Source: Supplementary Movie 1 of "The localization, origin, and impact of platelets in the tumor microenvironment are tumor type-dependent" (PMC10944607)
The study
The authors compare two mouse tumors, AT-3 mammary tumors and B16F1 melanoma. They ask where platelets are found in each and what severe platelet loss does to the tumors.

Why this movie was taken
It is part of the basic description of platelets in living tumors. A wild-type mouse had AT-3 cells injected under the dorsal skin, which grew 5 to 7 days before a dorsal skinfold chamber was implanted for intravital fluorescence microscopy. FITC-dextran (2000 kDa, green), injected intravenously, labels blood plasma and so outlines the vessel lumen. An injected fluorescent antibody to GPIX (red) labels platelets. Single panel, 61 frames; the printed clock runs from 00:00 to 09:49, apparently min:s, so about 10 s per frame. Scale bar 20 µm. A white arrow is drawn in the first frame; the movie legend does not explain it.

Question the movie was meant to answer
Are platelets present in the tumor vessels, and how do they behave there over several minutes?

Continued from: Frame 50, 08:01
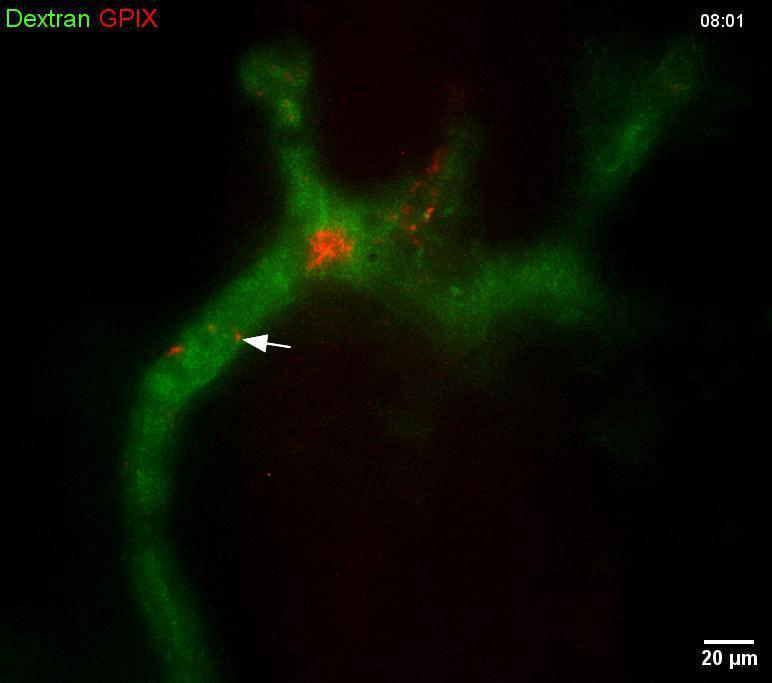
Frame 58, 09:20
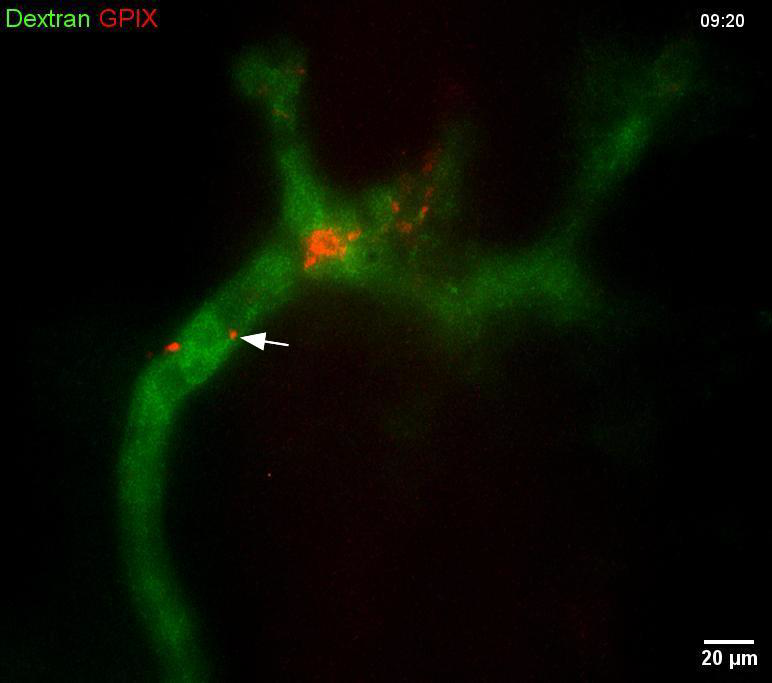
The vessel did release its captured platelet. Through 08:31–08:50 the outer-wall body and the arrowed platelet are sharp, yet nothing stays at the capture site, so focus no longer explains its absence. A body on the outer wall between that site and the older pair at 08:11 could be the same platelet sliding on, but it is gone by 08:31. Other platelets are still only visitors, including one at the inner wall at 09:10 that has left by 09:20.

The older pair and arrowed platelet have now kept their sites for over nine minutes, outlasting changing blood around them. That implies stronger local attachment than the briefly held platelet had, perhaps engaged integrins or exposed matrix. Plasma now sits as a bright stretch between dimmer ones, consistent with uneven passage of blood cells.

The aggregate has gained a small GPIX-positive projection toward the side branch. It is absent at 09:00 but present at 09:10 and clearer at 09:20, so a platelet may have joined; two frames are still too few to exclude one that is only pausing.

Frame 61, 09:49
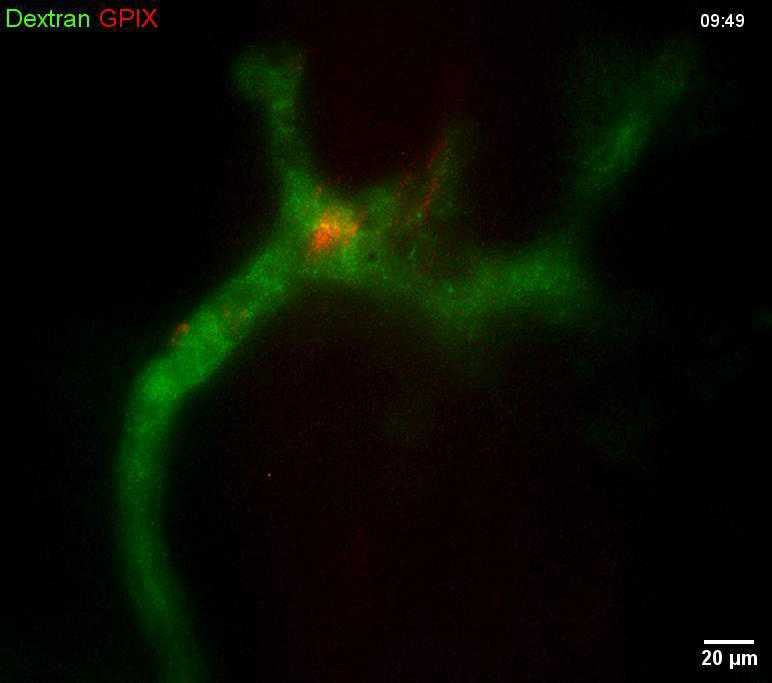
The tumor vessel ends the movie with its long-held platelets still in place and most others passing through. The outer-wall body and arrowed platelet are sharp at their sites through 09:39. An elongated platelet in the side branch has also kept a nearly constant spacing from the arrowed one since early in the movie, so that branch holds platelets too. At 09:49 the held platelets blur and shift by about 5 µm or more together with the aggregate, while the plasma outline barely moves, so tissue motion during the GPIX exposure explains this better than detachment.

Passing platelets still do not accumulate in the curved segment. One beside the arrowed platelet at 09:30 is gone by 09:39. A body on the outer wall near the branch point lies about 10 µm farther along ten seconds later; it may be rolling, or a second visitor. The aggregate's projection, however, is still attached at 09:30 and 09:39, about 30 s after it appeared. It is a candidate for a late addition of one or a few platelets, though the aggregate's total size stays within its earlier fluctuations.

Dark bands across the upper branch probably mark blood cells in single file. Dextran-bright specks near the side branch keep their places, so cellular uptake remains possible, while the fainter haze outside the vessels gives no sign of accumulating leak. Overall, platelets are present, but durable adhesion is local; this movie cannot show what those sites bind or what they do for the tumor.

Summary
In this AT-3 tumor, an irregular microvessel carries plasma, blood cells and platelets past a few sites that hold platelets. A GPIX-rich mass about 15 µm across, probably a platelet aggregate, stays at the branch point from 00:00 to 09:49, drifting only with the tissue. An outer-wall pair, the arrowed platelet and at least one platelet in the side branch also keep their sites. When they fade or jump together, as at 03:16, 07:51 and 09:49, the tissue has moved during the GPIX exposure. Other platelets come in pulses: they are numerous in the curved segment at 01:38–01:48, mostly gone by 02:17, and back at 02:56. Dark, cell-sized patches come and go in the plasma, partly from changing blood-cell content or flow and partly from motion and focus. One platelet was held on the outer wall from 04:45, moved about 8 µm along it by 07:32, and was no longer at its site at 07:41 or later. The aggregate changed outline without sustained growth, apart from a small projection from 09:10. Durable adhesion was therefore local, and most platelets passed through.

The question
Platelets are clearly present in this tumor vessel, and they behave in three ways. Most are visitors, seen at a place for one frame (01:48 against 02:17). A few stay throughout: the aggregate, the outer-wall pair and the arrowed platelet (compare 00:00, 04:05, 06:43 and 09:39). One attached for more than two and a half minutes and then left (04:45, 06:43, 08:31–08:50). The movie answers presence clearly and behavior partly. Frames 10 s apart cannot give speeds, flow direction or very brief contacts, and focus changes and tissue motion interrupt tracking. It shows one field, with no normal vessel or B16F1 tumor for comparison, and does not test platelet loss.

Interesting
First, the aggregate persists without steady growth although platelets pass close by. Its surface may recruit poorly, or gain and loss may balance; the projection that stays attached from 09:10 to 09:39 may be one such gain. I am confident about the lack of steady growth in this plane, but not the cause. Faster volumetric imaging with a second, later platelet label, plus P-selectin and fibrin markers, could separate these.

Second, one platelet attached, shifted along the wall and disappeared. This could reflect reversible GPIb–von Willebrand factor bonds, which can support translocation but not firm adhesion (PMC4284388). Attachment is fairly convincing; the mechanism is a guess. Sub-second imaging with GPIb or integrin αIIbβ3 blockade would test it.

Third, the side branch also retains platelets. An elongated GPIX-positive body there keeps a nearly constant spacing from the arrowed platelet for about nine minutes, and the apparent changes in platelet number around it track focus. That it is held is fairly clear; whether flow there is slow or absent, or the wall is adhesive, is unknown. Fast imaging focused on that branch, with endothelial and von Willebrand factor labels, would tell.

